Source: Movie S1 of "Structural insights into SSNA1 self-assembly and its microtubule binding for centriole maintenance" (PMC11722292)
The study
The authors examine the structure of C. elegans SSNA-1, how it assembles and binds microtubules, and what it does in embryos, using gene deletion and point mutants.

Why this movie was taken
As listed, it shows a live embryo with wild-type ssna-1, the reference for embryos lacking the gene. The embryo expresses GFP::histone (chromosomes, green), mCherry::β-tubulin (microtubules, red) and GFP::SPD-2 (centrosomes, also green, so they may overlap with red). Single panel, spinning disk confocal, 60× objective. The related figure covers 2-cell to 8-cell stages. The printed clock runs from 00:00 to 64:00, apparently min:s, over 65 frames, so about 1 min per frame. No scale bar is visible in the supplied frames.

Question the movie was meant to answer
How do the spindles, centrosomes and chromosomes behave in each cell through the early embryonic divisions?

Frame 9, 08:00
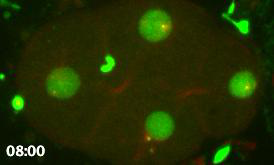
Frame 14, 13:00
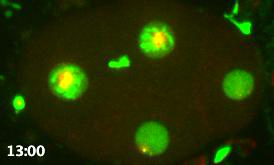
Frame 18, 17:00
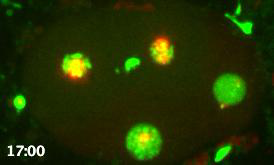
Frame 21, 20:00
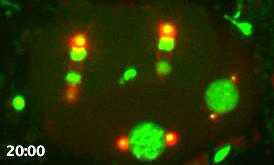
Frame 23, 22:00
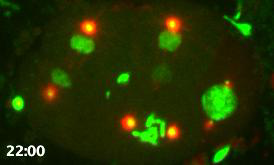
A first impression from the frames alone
In each of several cells one SPD-2 focus reaches the nucleus while its partner is left behind. Frames: one focus sits at the nuclear edge while the other stays clearly away in ABp (about 04:00), EMS (07:00-08:00), ABp's upper daughter (27:00-29:00) and its ventral daughter (57:00-63:00). In the last case the stray focus is an isolated spot with almost no tubulin at 60:00-62:00. In each case the trailing focus later nears the nucleus. Known: dynein at the nuclear envelope draws centrosomes in. Inference: the two separated centrioles may differ in age, residual nucleating material or capture by dynein. Other in-focus pairs do not show it clearly, so it is recurrent but not shown to be universal.

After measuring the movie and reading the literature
Sister centrioles return to the nucleus unequally
In 6 of 10 scored cells of one early worm embryo, one of two newly parted centrioles was at the nucleus while the other was still a micrometre or more away, but nothing in the movie shows that the two centrioles differ.

At the end of each division a worm spindle pole loses its pericentriolar material and its two centrioles come apart, each to become a centrosome of the next cycle. The first reader saw that in several cells one SPD-2 focus reaches the nucleus while its partner is left behind.

What is seen. Of 10 wild-type pairs scored in this one embryo, 6 have a frame with one focus at the nuclear outline and the other at least about 1.2 um away; 3 have a gap of at least 2 um; 4 never do. All four named cells are among the six, but ABp rests on one frame. In ABp the gap is about 4.5 um at f5; in EMS about 3 um at f10-11; in the ventral daughter of ABp's upper daughter 3.8 um at f60-62, where the focus first moves away and then returns to 7.6 px. ABp's upper daughter shows about 1.5 um. Both foci are measured at the nucleus at the end in EMS only. Distances are 2D and the frames look like projections, so the gap is a lower bound but contact by the leader is unproven.

What is not shown. Centriole age, residual nucleating material and dynein capture were offered as reasons. Age is unlabelled and force was not perturbed. The stray focus has no less tubulin than its partner, and neither leader nor trailer is consistently richer in SPD-2. I tested a simpler geometric idea and it failed: alignment with the nucleus does not predict lag size (rho 0.02). One cell lags after splitting tangentially; two that split radially do not meet the criterion. Pairs may tend to split radially at first (p 0.026 post hoc; p 0.10 over all frames). My reading, ordinary separation with no intrinsic difference, is therefore inference.

Movie 2 gives no clear repeat: its EMS has no lag and its E cell is suggestive. One embryo per genotype cannot show an effect of ssna-1.

The source paper neither states nor plots this: Fig. 1D, its text, supplement and Fig. 6 were checked. The nearest known paper shows centriole separation in ABp at mitotic exit, with SPD-2 left on two foci and cortical force helping. The sister SSNA-1 paper scores centrosome detachment in about 15% of mutants, so a brief wild-type gap is worth bearing in mind there. What remains new is only the staggered arrival in 6 of 10 pairs: real, small, and unexplained.

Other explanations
1. Intrinsic age or PCM asymmetry between the centrioles, about 8%. Against: no consistent SPD-2 or tubulin difference. Neither marker reports age, and one paper states that no worm age marker is known. Needs photoconversion; cannot be run here.
2. Stochastic difference in envelope dynein/ZYG-12 capture as the main cause, about 12%. For: variable lag not predicted by geometry. Needs dynein or ZYG-12 depletion; cannot be run here.
3. Stray foci are PCM packets or a neighbour cell's centriole, about 3%. Against: SPD-2 does not localise to packets; tracks start from a resolved pair and the focus is compact and as bright as its partner. For: one weak linking frame (f59) and no membrane marker.
4. Projection or focus artefact for the whole effect, about 2%. Foci over nuclei suggest a projection, so 'at the nucleus' may mean above or below it. A 2D gap is a lower bound on the true gap, so the trailing gap is real; the lead's contact is unproven.
5. Noise or compression, <1% for the strong cases (25-55 SD); possible for EMS f10 and ABp-upper f29.

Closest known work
Nearest: PMC6684319 (opened). Same cell (ABp) and same event at 1-min frames: SPD-2 dissolves to remain on two centrioles, SAS-4 foci part by >1 um, helped by cortical force. What is left as new is only the staggered arrival at the nucleus in 6 of 10 pairs of one embryo; a word search there for nucleus/nuclei found no match.
PMC12141670 (opened): same markers. WT centrioles disengage in telophase; ~15% of ssna-1(Δ) embryos show a centrosome detached from the nuclear envelope. A transient wild-type gap is not reported in the passages read.
PMC3722485 (opened): mitotic centrioles separate under cortical forces in disassembling PCM; no nuclear-arrival comparison in the passages read.
PMC10627822 (opened): dynein-dependent spacing; says centrosomes are always associated with nucleus or spindle, which this embryo qualifies for a few minutes.
PMC5829501 (opened): PCM disassembly by PP2A and pulling; no such lag in the passages read.
PMC7255964 (opened): photoconversion of centriole age; inheritance random in two late lineages; no nuclear distance.
PMC5342823 (opened): SAS-7; mother-daughter difference in duplication competence, not nuclear arrival.

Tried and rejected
Rejected after testing: that a pair pointing at the nucleus gives a larger lag (rho 0.02, p 0.96); my earlier geometric reading is withdrawn. Also rejected: that the stray focus has less tubulin than its partner, and that the leader is always brighter. Automatic spot-finding alone confused chromatin and debris with foci, so tracks were hand-seeded. Frame differences show no repeated frames. Five frames whose lead was unresolved were left out of the pair measures. P2 and ABa of the wild type could not be scored because the pair overlapped or lay over the nucleus; the C and P3 pairs were not scored. Literature searches found no report of sequential nuclear capture; they cover titles and abstracts only.

